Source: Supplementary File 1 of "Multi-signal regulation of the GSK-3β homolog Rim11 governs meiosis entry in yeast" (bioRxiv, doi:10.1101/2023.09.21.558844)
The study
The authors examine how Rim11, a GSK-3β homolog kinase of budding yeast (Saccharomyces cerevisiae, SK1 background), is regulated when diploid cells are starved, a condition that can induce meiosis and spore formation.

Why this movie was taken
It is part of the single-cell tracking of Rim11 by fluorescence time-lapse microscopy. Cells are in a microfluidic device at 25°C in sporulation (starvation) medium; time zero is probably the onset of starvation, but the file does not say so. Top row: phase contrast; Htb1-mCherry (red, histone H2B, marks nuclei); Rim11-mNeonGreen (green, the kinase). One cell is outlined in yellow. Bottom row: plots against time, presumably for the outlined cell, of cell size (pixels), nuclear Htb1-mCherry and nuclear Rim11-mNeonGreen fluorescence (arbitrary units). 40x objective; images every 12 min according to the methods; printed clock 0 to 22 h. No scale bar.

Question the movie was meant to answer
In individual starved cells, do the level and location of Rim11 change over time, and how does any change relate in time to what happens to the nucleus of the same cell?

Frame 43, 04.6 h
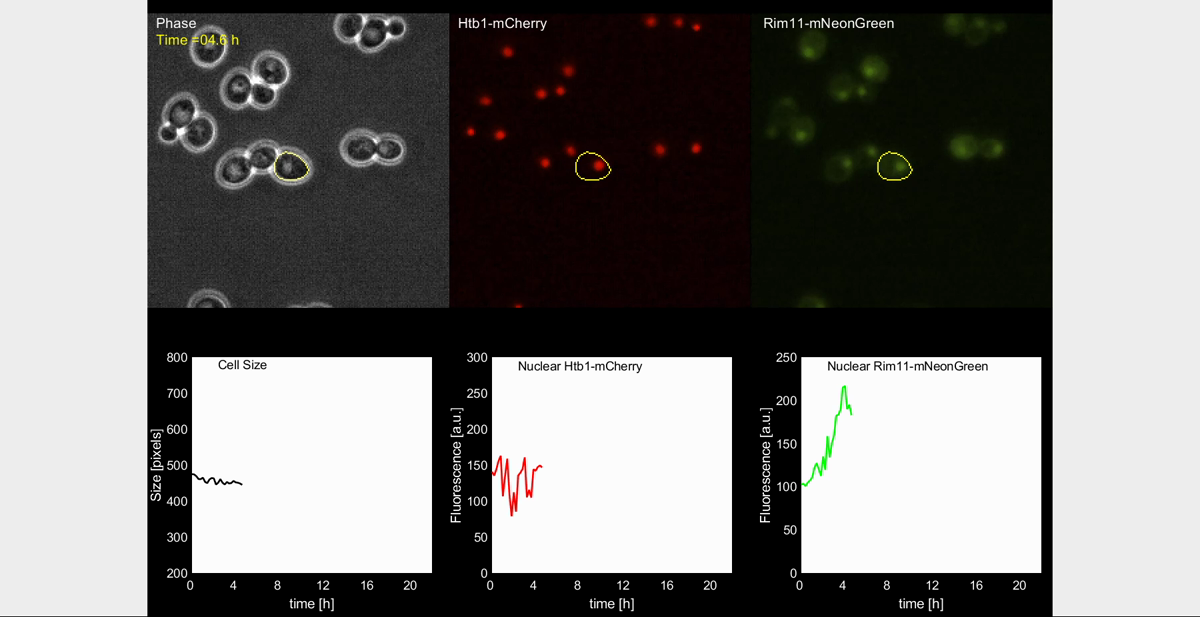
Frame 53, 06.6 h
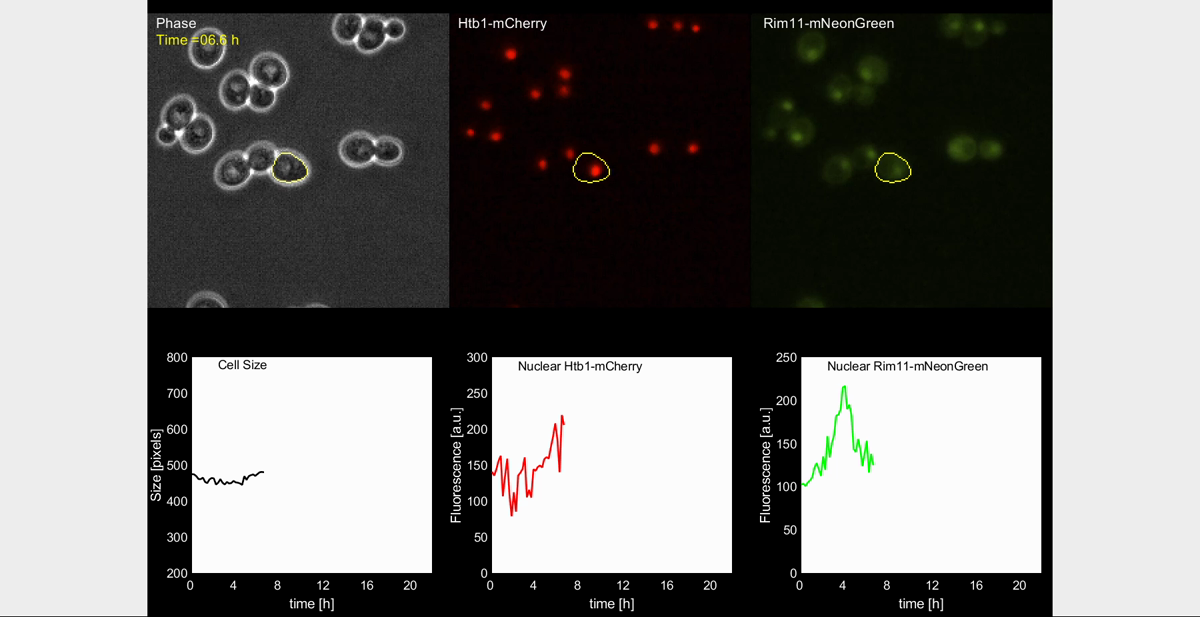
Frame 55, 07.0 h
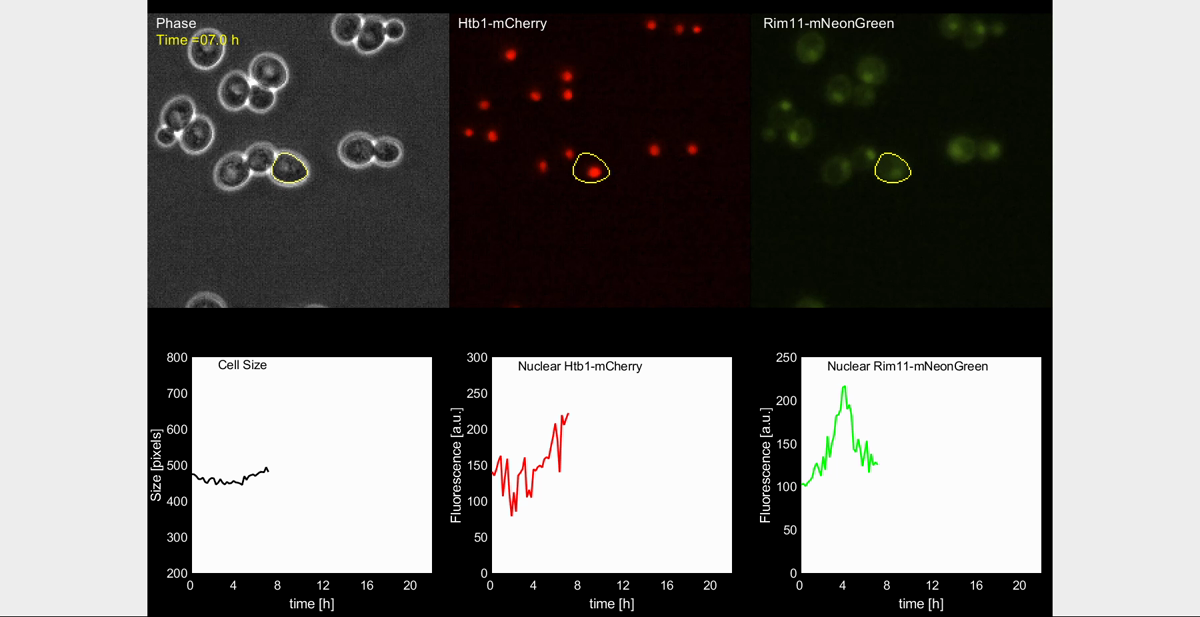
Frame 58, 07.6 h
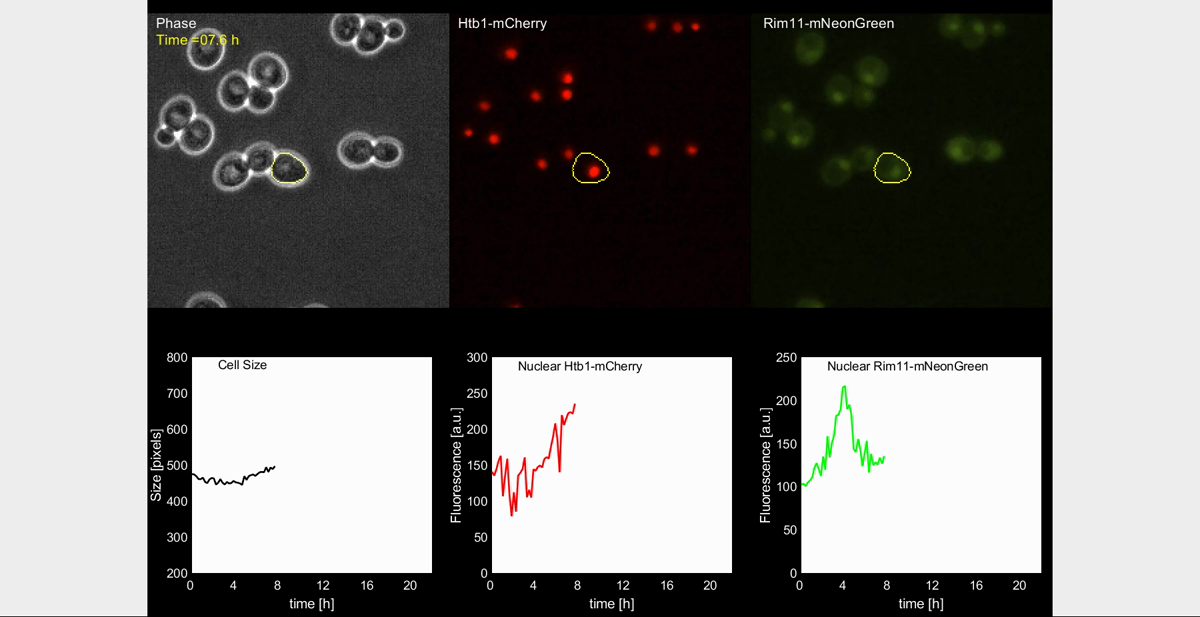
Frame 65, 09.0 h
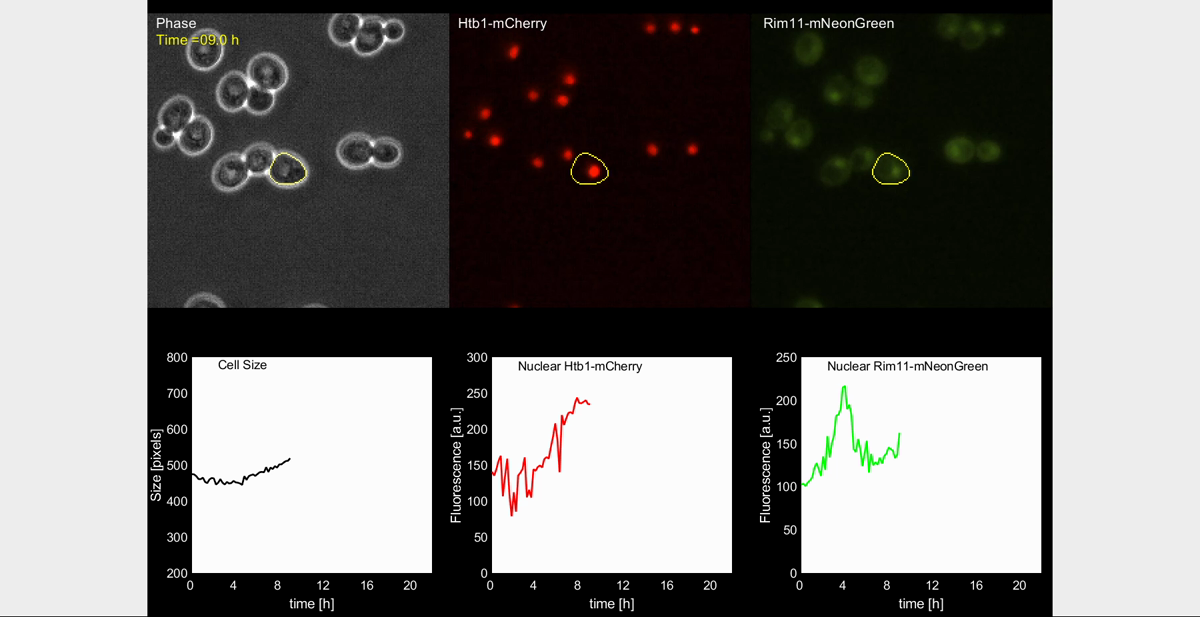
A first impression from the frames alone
Nuclear Rim11 is lost in two separate steps with a partial plateau between, and the second step ends below the starting level. Frames: nuclear Rim11 peaks near 217 at 4.0 h and falls to about 125 by 6.6 h. It holds at roughly 125-145 until 11 h, then declines to about 70 by 14.8-15.2 h, where nucleus and cytoplasm are equal. Htb1 rises during the first fall and through most of the second, so focus does not explain either. The cytoplasm dims little. Inference: two pools or two mechanisms may be involved. The first could be the end of a regulated import or retention pulse. The second could be loss of a basal nuclear anchor such as Ume6, because even the enrichment seen at 0 h disappears before MI. A single export or dilution process would not readily give a plateau of more than 4 h.

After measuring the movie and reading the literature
Kinase leaves the yeast nucleus in two steps
In four of six starving yeast cells seen to undergo meiosis, the kinase Rim11 left the nucleus in two clear stages (a partial drop after its early peak, a steady or partly recovering stretch, then near-complete loss before the first division); one more cell was borderline, one declined almost continuously, and the cause is untested.

No mechanism could be tested in these movies: there is no NDT80 arrest, stabilised Ume6 or nuclear volume. What can be tested is the time course.

Rim11, the yeast GSK-3 kinase that licenses early meiotic genes, enters the nucleus in starvation and leaves before meiosis I. In the outlined cell I measured nuclear Rim11 falling from 74 to 56 after the 4 h peak, holding at 56-64 until 11 h, then falling to 32 by 15 h, with cytoplasm at 24-30 throughout. This agrees with the authors' plot.

Including five unoutlined neighbours, four of six meiotic cells hold flat or rebound between the falls more than simulated single decays do; one is borderline (E, p=0.053) and one declines nearly continuously (B, p=0.08). All six end below where they began. A flat stretch is not special to meiosis: three of five non-dividing cells, whose signals fluctuate, also meet that criterion, although none prefers a two-drop fit. That fit preference is itself fragile: it survives removal of the first hour after the peak in three of six.

The firmest addition is timing. The second fall precedes meiosis I in all six cells, by 1.0-3.2 h when the fit may run past division; randomly placed falls are this consistent in under 1% of trials. The peak-to-second-fall interval varies from 3.6 to 9.5 h.

In the one four-colour cell, Ume6 and Ime1 still rise during the first fall, so there it is not loss of Ume6. The plotted second fall accompanies Ume6's, but raw pixels show Rim11 slipping about 1 h earlier, against Ume6 loss as the trigger. The paper's Figure 5 shows that Ime1 and kinase activity boost early nuclear Rim11 while a residue persists without them, compatible with two pools. Ume6 is known to fall on NDT80 induction (PMC10550318). A pulse that ends, then clearance near prophase exit, is my leading inference. Nuclear enlargement could still prop up the plateau, though the outlined cell's Htb1 area is constant.

The paper already reports that Rim11 is lowest at meiosis I and plots it below its start, but averages and models one decay. I found no two-stage loss before meiosis in the passages read of the published version or in searches; Figure 3E's fast-then-slow fall follows refeeding.

Decisive test: apply the flat-stretch and timing tests to the authors' hundreds of traces, then to NDT80-arrested cells, where the second fall should vanish.

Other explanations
1. Optical plateau (about 20%). FOR: the plateau overlaps the Htb1-bright stage; Htb1 area grows before MI in C (41 to 85 px) and D (59 to 87). AGAINST: constant in the outlined cell (92-100 px); A's rebound comes as Htb1 falls from 215 to 180. Not excluded without 3D volume.
2. One continuous decay sampled noisily (about 18%). FOR: population means are smooth (Figs 1H, 1I, 7B, 7C); B, and borderline E; dropping the first hour removes the preference in B, C, F; flat stretches also occur in 3/5 non-dividing traces. AGAINST: A, C, D, F beat simulated single decays; averaging cells with different plateau lengths would smooth two steps (inference).
3. Mask, focus or nuclear change near division (about 7% for the main movie; about 30% for the four-colour cell). AGAINST in the main movie: hourly Htb1 medians in the last 2 h stay at 175-242 in all six while Rim11 falls. The 162 and 195 spikes are treated as noise or focus.
4. Bleaching: cytoplasm flat; green stays above the meiotic end level in most non-dividing nuclei, though N5 drops at the end. Unlikely.
5. Dilution: size rises from about 450 to 600 without matching the steps, and cytoplasm does not fall. Unlikely.
6. mCherry bleed-through: N3's Htb1 rises to the display ceiling with no matching green rise. Unlikely.

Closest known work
PMC11294583 (published version; opened as passages). Same: same data; nuclear Rim11 peaks hours before MI and is lowest at MI; Ume6 declines later. Differs: one decline. Left as new: the plateau or rebound in 4/6 cells, and a second fall timed to MI rather than to the peak.
PMC10550318 (opened). Same: Ume6, of the same module, is removed on NDT80 induction at prophase exit, Cdc20-independent. Differs: bulk blots; no Rim11 localisation in passages read.
PMC8224235 (opened as passages). Same: Ume6 stable early, reduced late. Differs: no Rim11 dynamics, no single cells.
PMC2882377, PMC4966820, PMC3290606, PMC3772702: search openings only, not opened.
Seven searches found no biphasic Rim11 loss; limited to openly licensed titles and abstracts.

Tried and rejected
Frame freezing excluded by removing frozen frames; bleaching, dilution and bleed-through judged unlikely. The two-drop fit alone is weak evidence: it uses the sharp peak, and dropping the first hour removes its preference in B, C and F (-1.6, -6.5, -0.4) but not A, D, E (10.1, 19.5, 3.1); in C and F the first fall is nearly over by then. A direct flat-stretch test was therefore added; it fails in B, is borderline in E, and is also met by 3/5 non-dividing cells, so I dropped the claim that plateaus are absent from non-dividing cells. The first timing link was bounded at MI; it survived an extended window and a random-timing null, but MI times come from my Htb1-drop detector and n=6. First-step amplitudes in A and E are unconstrained and unused. First digitisation of movie 2 was contaminated by text and redone; its time axis is off by about 0.5 h, so only simultaneity is used. The printed clock of movie 2 counts frames, not hours.

